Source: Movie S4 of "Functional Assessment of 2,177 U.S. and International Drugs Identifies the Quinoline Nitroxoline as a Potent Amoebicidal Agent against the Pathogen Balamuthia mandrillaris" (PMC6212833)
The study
The authors screen clinically approved compounds for activity against B. mandrillaris, which infects the human brain, and follow up on the quinoline antibiotic nitroxoline in amoeba cultures, human cell lines and human brain slices. The amoeba has two forms: trophozoites (pleomorphic, elongated or rounded, often with branched pseudopodia) and cysts (spherical, generally smaller, sometimes with visible layers).

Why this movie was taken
It is the drug-treated condition of the brain slice experiment; companion movies show vehicle-only slices, uninfected or infected. A 300 µm thick slice of primary human cortical tissue was inoculated with 10,000 trophozoites and given 35 µM nitroxoline at the same time. Medium below the culture insert was replaced with drug-free medium at 20 h. Filmed 4 days after inoculation, at an edge of the slice. Single-panel bright-field time-lapse, no fluorescent marker. 13 frames, clock printed from 0 to 120 seconds (about 10 s apart). Scale bar 200 µm.

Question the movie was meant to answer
What do the amoebae and the tissue edge look like after this treatment, and does anything move?

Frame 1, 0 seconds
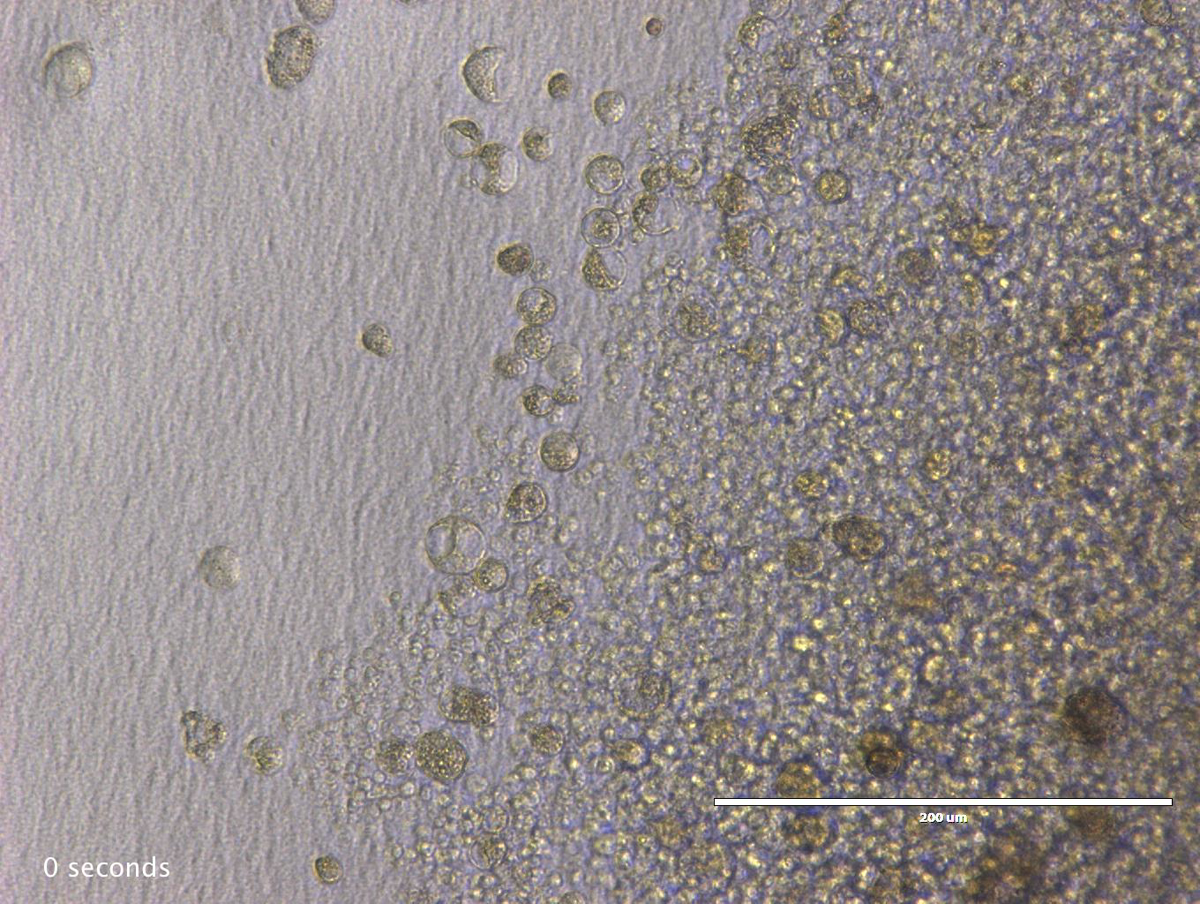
At this slice edge, Balamuthia has shared four days of culture with human cortex. Its trophozoites normally crawl with branched pseudopodia, which they also use to invade tissue, and feed on human cells. Under stress they can round up and build a walled, dormant cyst. The cortical slice offers densely packed neurons, glia and their processes as prey. Nitroxoline chelates metal ions; in Balamuthia cultures, added copper or iron rescues the amoebae from it (PMC12793457), though bright-field contrast cannot show that mechanism here. Drug was supplied for the first 20 h, so by day 4 the amoebae have had about three days without fresh drug in which any survivors could recover and feed.

The presumed amoebae now look mostly rounded, with no obvious branched pseudopodia. Granular spheres, most of them roughly 10 to 26 µm across, line the tissue margin, with a few scattered beyond it and others on or within the slice. In several, the granular cytoplasm is pushed into a crescent beside a clear compartment, which could mean swelling or blebbing of dying cells, a large vacuole, or a protoplast shrunken inside a cyst wall. In cerebral organoids, nitroxoline-treated Balamuthia likewise had large empty spaces in the cytoplasm, some with fragmented nuclei (PMC11218984), which favours damage without proving it here. The tissue remains a dense mass, thinning at its border to loose round bodies about 5 to 7 µm across, which may reflect slicing or earlier damage. A single frame cannot separate dormant from dead; the following two minutes will test for movement.

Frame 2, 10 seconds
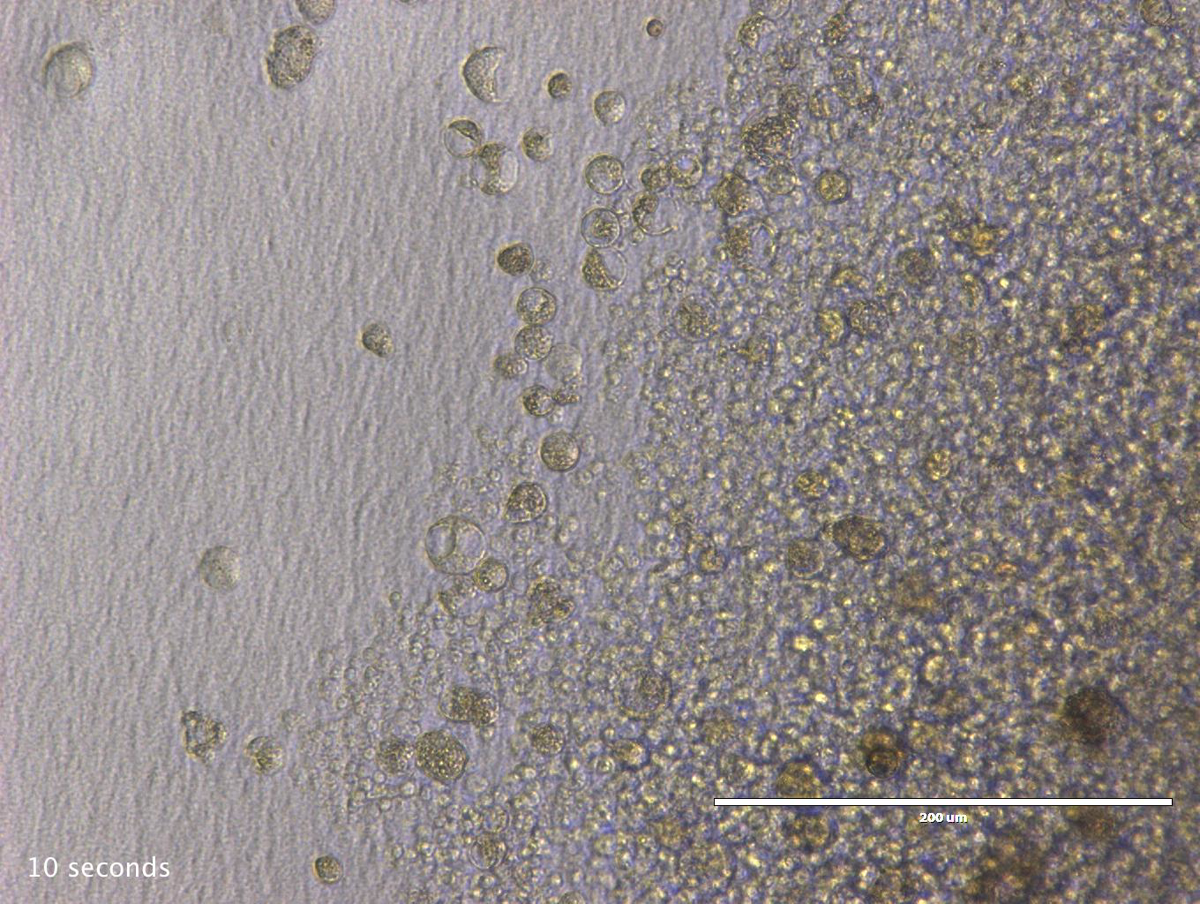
The presumed amoebae hold still over these 10 seconds: each rounded cell along the margin and within the slice keeps its position and outline, and none puts out a pseudopod. The clear compartments beside the granular crescents also keep their size, so no cell is visibly swelling, bursting or emptying a vacuole. Stillness outside does not mean stillness inside, however. In most crescent cells every granule stays put, but in a few, including a teardrop-shaped cell in the middle of the margin, the granules rearrange within the fixed outline. That could be Brownian jostling in liquefied cytoplasm or residual living motion. The cortical cells at the border stay in place, with no sign of being pushed aside or engulfed.

This fits cells whose crawling has stopped, as expected of cysts or dead amoebae. It is weak evidence so far, because Balamuthia crawls slowly and a living trophozoite might shift only slightly in 10 seconds. Contractile vacuoles in other amoebae often take tens of seconds or longer to fill and empty, so the steady clear compartments do not yet rule out a living cell.

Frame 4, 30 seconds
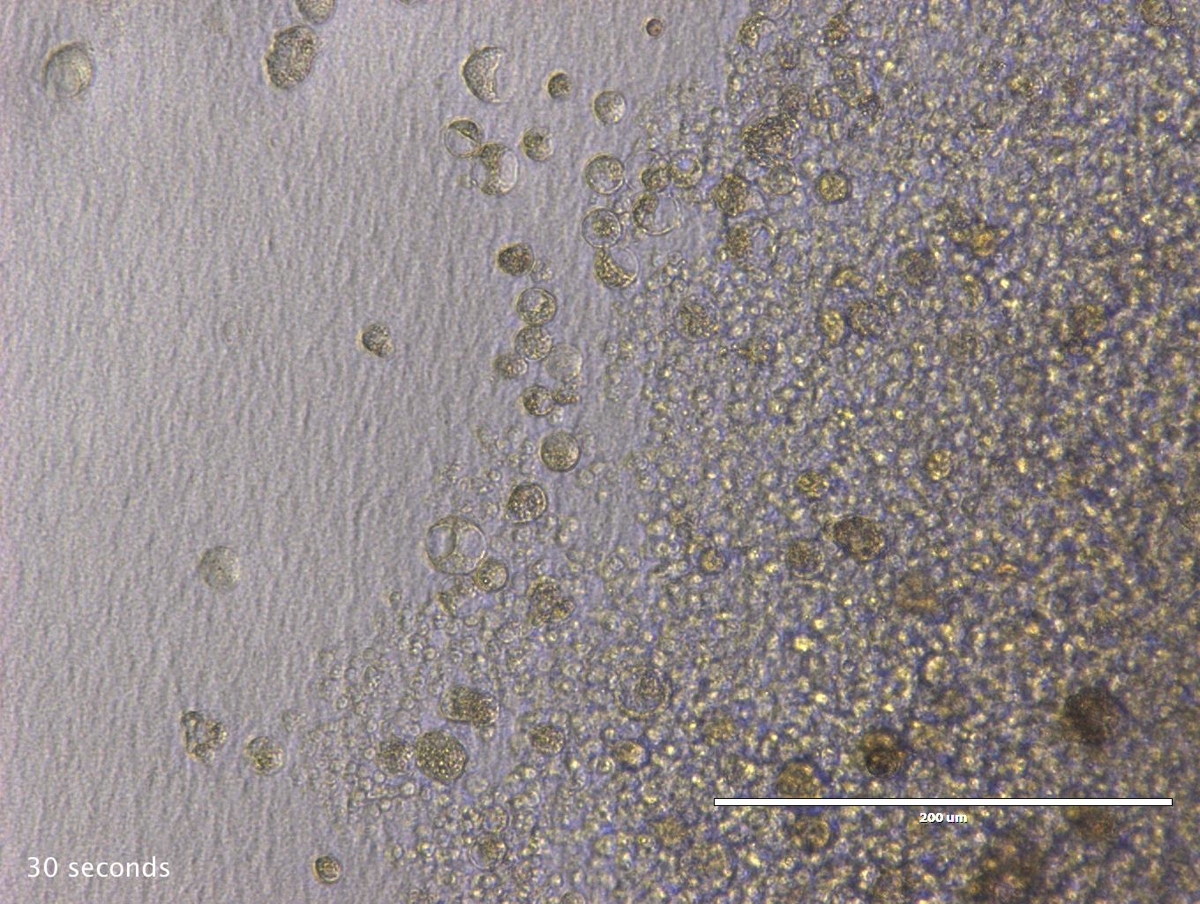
One amoeba shifts abruptly while nearly all the others stay fixed. At the upper part of the margin, a rounded cell with its granular cytoplasm pressed against one side jumps about 5.5 µm toward the tissue between 20 and 30 seconds, after holding still. Its granular crescent turns partly round the cell and looks thinner, while the clear compartment stays attached.

The event is mechanical and local, because it is shared. The sphere touching this cell keeps its place, but its granular core shifts or rolls inside the clear rim. Small border cells some 20 to 30 µm away, on the tissue side, shift the same way by about 0.3 to 1 µm in the same interval. Probably the amoeba was tethered to the tissue border and slipped when that link pulled or relaxed; a small fluid disturbance could do the same. Crawling would normally involve a leading pseudopod and sustained advance, and none is visible; a brief contraction of the cell cortex cannot be excluded. Cysts and dead cells can both roll, so this does not settle viability.

The remaining amoebae show no clear crawling, and no cortical cell is visibly engulfed.

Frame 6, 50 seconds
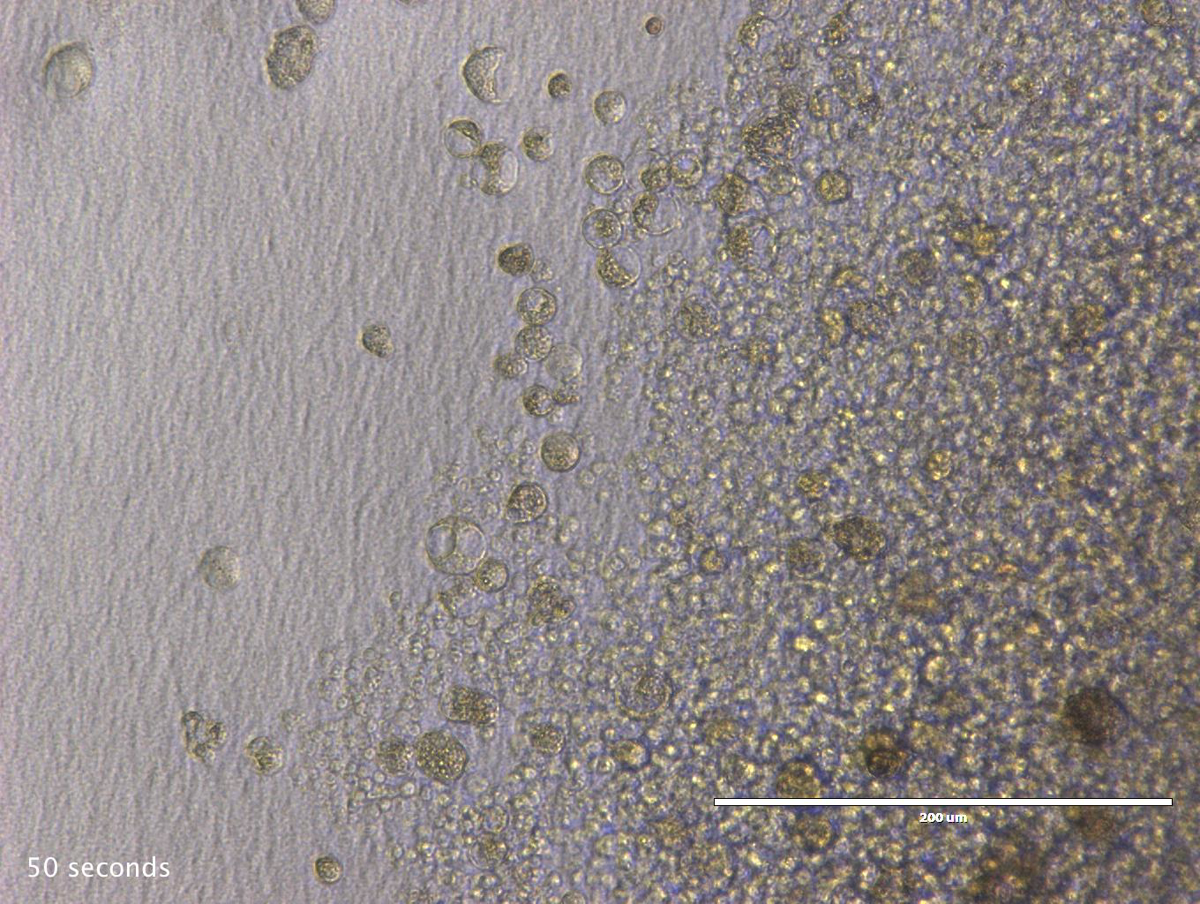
The amoebae do not crawl. Apart from the loose cell at the upper margin, the rounded cells along the margin keep their places and outlines from 30 to 50 seconds, and none extends a pseudopod. The loose cell creeps only about 0.7 µm further toward the tissue, most of it in the first 10 seconds, and its granular cap looks slightly broader and turned, probably a small further roll. A single jump followed by settling supports passive movement over crawling.

Stillness is now stronger evidence. In the untreated infected companion movie, a crawling trophozoite advances at roughly 0.15 µm per second, so 50 seconds of sustained crawling would have carried a cell several micrometres. The clear compartments also show no fill-and-empty cycle, though slow or stalled vacuoles remain possible.

The slice itself is not perfectly still. Relative to the margin cells, the tissue behind them has crept inward together, by about 0.5 µm since the start, carrying its dark granular cells along. This is probably passive relaxation of a soft slice, although slow focus drift in thick tissue could contribute. No cortical cell is individually pushed aside or engulfed. Active grazing is therefore not evident here, but immobility alone still cannot separate viable cysts from dead cells.

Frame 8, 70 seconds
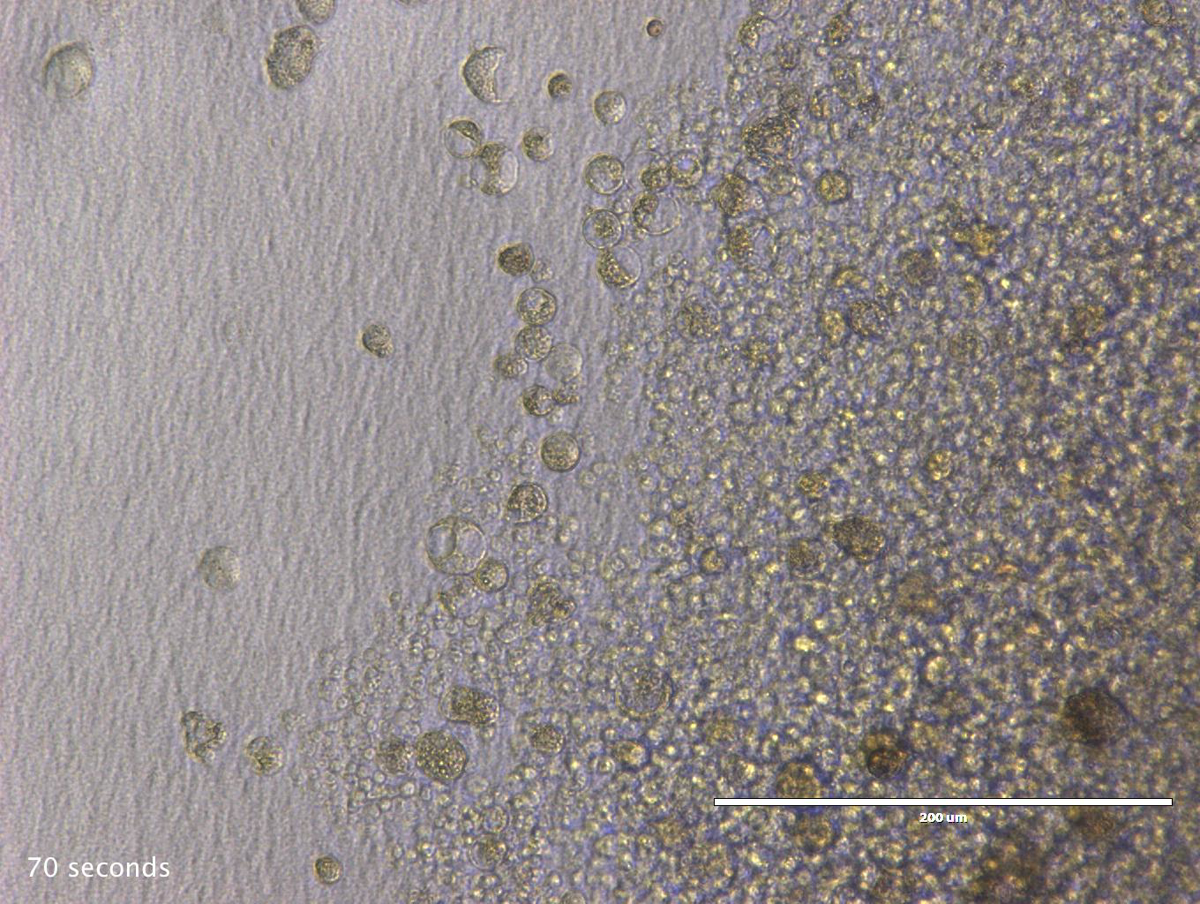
The amoebae remain arrested from 50 to 70 seconds. The rounded cells along the margin keep their places and outlines, and no pseudopod appears. The loose cell at the upper margin moves by only about 0.1 µm, so its earlier jump remains an isolated event, more like passive rolling than the start of crawling.

The granular crescents and clear compartments also persist without visible filling or emptying. That makes an actively cycling vacuole less likely and favours a stable separation, either a bleb or swollen space in a dead cell, or a protoplast pulled away from a cyst wall. A few cells have a ring around granular contents, which would suit a cyst, but distinct wall layers are not resolved. In culture, nitroxoline-treated Balamuthia fails to switch on key encystment genes and forms misshapen cysts (PMC12793457), so a cyst-like outline here need not mean a sound, dormant cyst.

A minority of cells, such as a double-lobed granular one at the lower margin, continue to reshuffle their granules inside a fixed outline. The tissue creeps a little further inward as a sheet, with no visible engulfment. Whether any amoeba could revive would need a regrowth test in drug-free culture.

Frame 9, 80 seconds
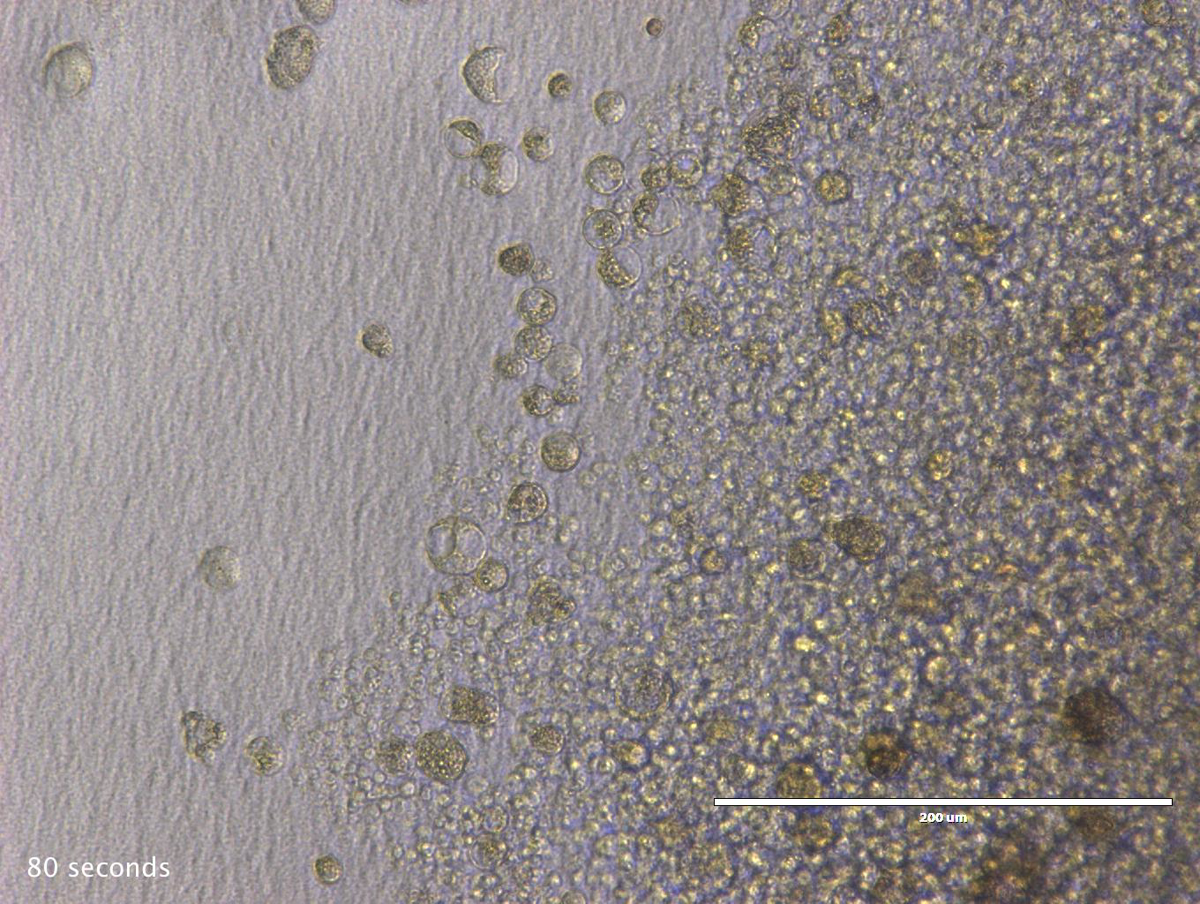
The system barely changes from 70 to 80 seconds. No pseudopod pushes between the cortical cells, and the dark granular cells over the tissue keep their outlines, moving only with the slow inward creep of the slice, about 0.1 µm in this interval. One of them shows a slightly clearer rim, but this is no more than a small focus or noise difference and does not indicate wall building, which in amoebae generally takes hours. The granular texture inside several dark cells shifts from frame to frame more than the tissue around them does, so their contents are probably not set solid.

The identity of these cells is less certain than that of the spheres at the margin. The uninfected companion slice also contains a few dark granular bodies of similar appearance, so some here may be human cells or debris. If they are amoebae, the arrest covers the tissue as well as its exposed edge. Bright-field cannot show whether they lie inside the slice or on its surface, so drug penetration cannot be inferred.

The cortical cells show no individual disturbance. That does not mean the neurons and glia are healthy, since most would barely move in this time whether alive or dead.

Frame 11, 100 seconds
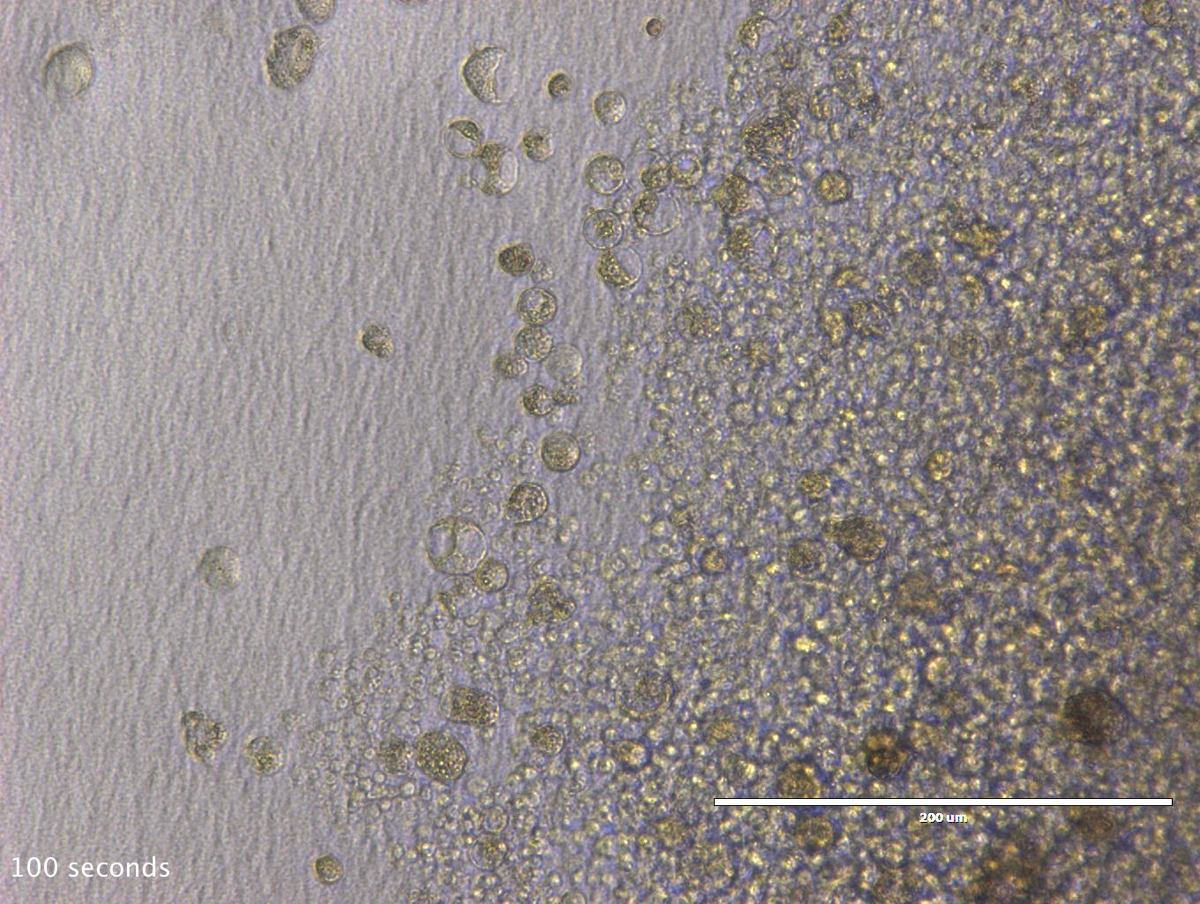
The amoebae stay arrested from 80 to 100 seconds. They hold their rounded outlines at the margin, and none sends a pseudopod between the cortical cells. At the pace of a crawling trophozoite in the untreated companion, about 0.15 µm per second, 100 seconds of sustained movement would carry a cell most of its own diameter, so active crawling is now unlikely for the cells in view, although a living amoeba could still be pausing.

Inside the cells, two states are apparent. Most crescent cells keep their granules in the same arrangement, as if the contents were fixed or jammed. A minority, including the teardrop cell in the middle of the margin and the double-lobed one lower down, change their granule pattern at every sample while the outline stays the same. In crawling amoebae, streaming carries granules toward an advancing front; here there is no front and no consistent direction, so Brownian jostling in fluid cytoplasm is the likelier cause. Slow residual transport in a living cell cannot be excluded.

The tissue continues its slow, collective inward creep, about 0.2 µm in this interval. Cyst viability remains open.

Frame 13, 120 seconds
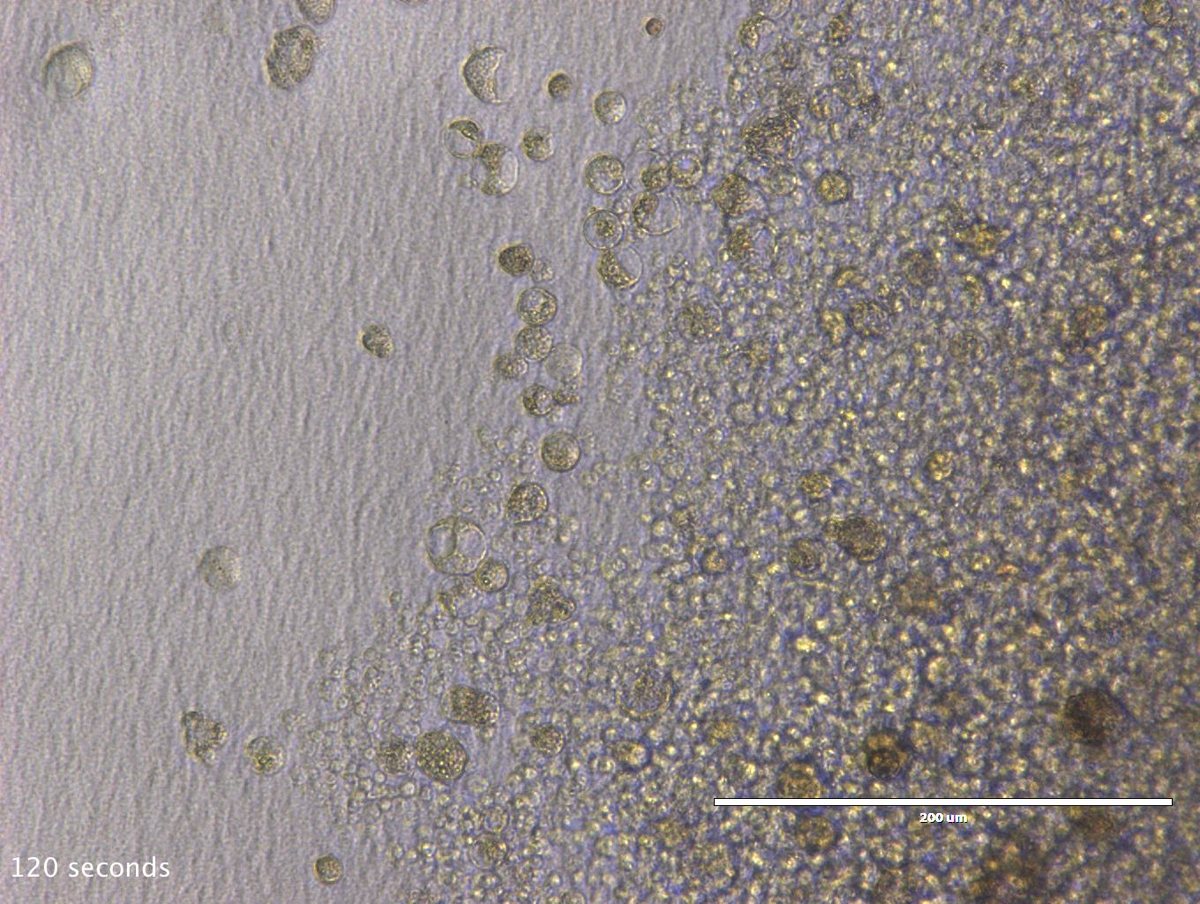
The amoebae complete the two minutes without resuming movement. From 100 to 120 seconds, the rounded cells at the margin keep their positions and outlines, and no pseudopod appears. The loose cell at the upper margin also stays put, leaving its earlier jump as the only displacement of a whole amoeba by several micrometres, probably passive. A minority of cells still reshuffle granules inside fixed outlines.

The cortex remains a dense mass beside these inactive amoebae, although as a sheet it has crept inward by up to about 1.2 µm over the two minutes relative to the margin, dark cells included. The uninfected companion shows no comparable creep, but one slice of each cannot say whether that is biological.

The untreated infected companion shows what feeding trophozoites can do by day 4: motile, branched amoebae fill the field and no tissue edge is left. Beside that, the continuous mass here suggests that destruction was limited, although the loose border cells, absent from the sharper uninfected edge, leave room for some earlier damage. With about three days since the medium was replaced, the absence of visible grazing fits an effect of nitroxoline that outlasted the exposure, through killing, encystment or both; drug retained in the tissue could also contribute. This one edge cannot show that the whole slice was cleared.

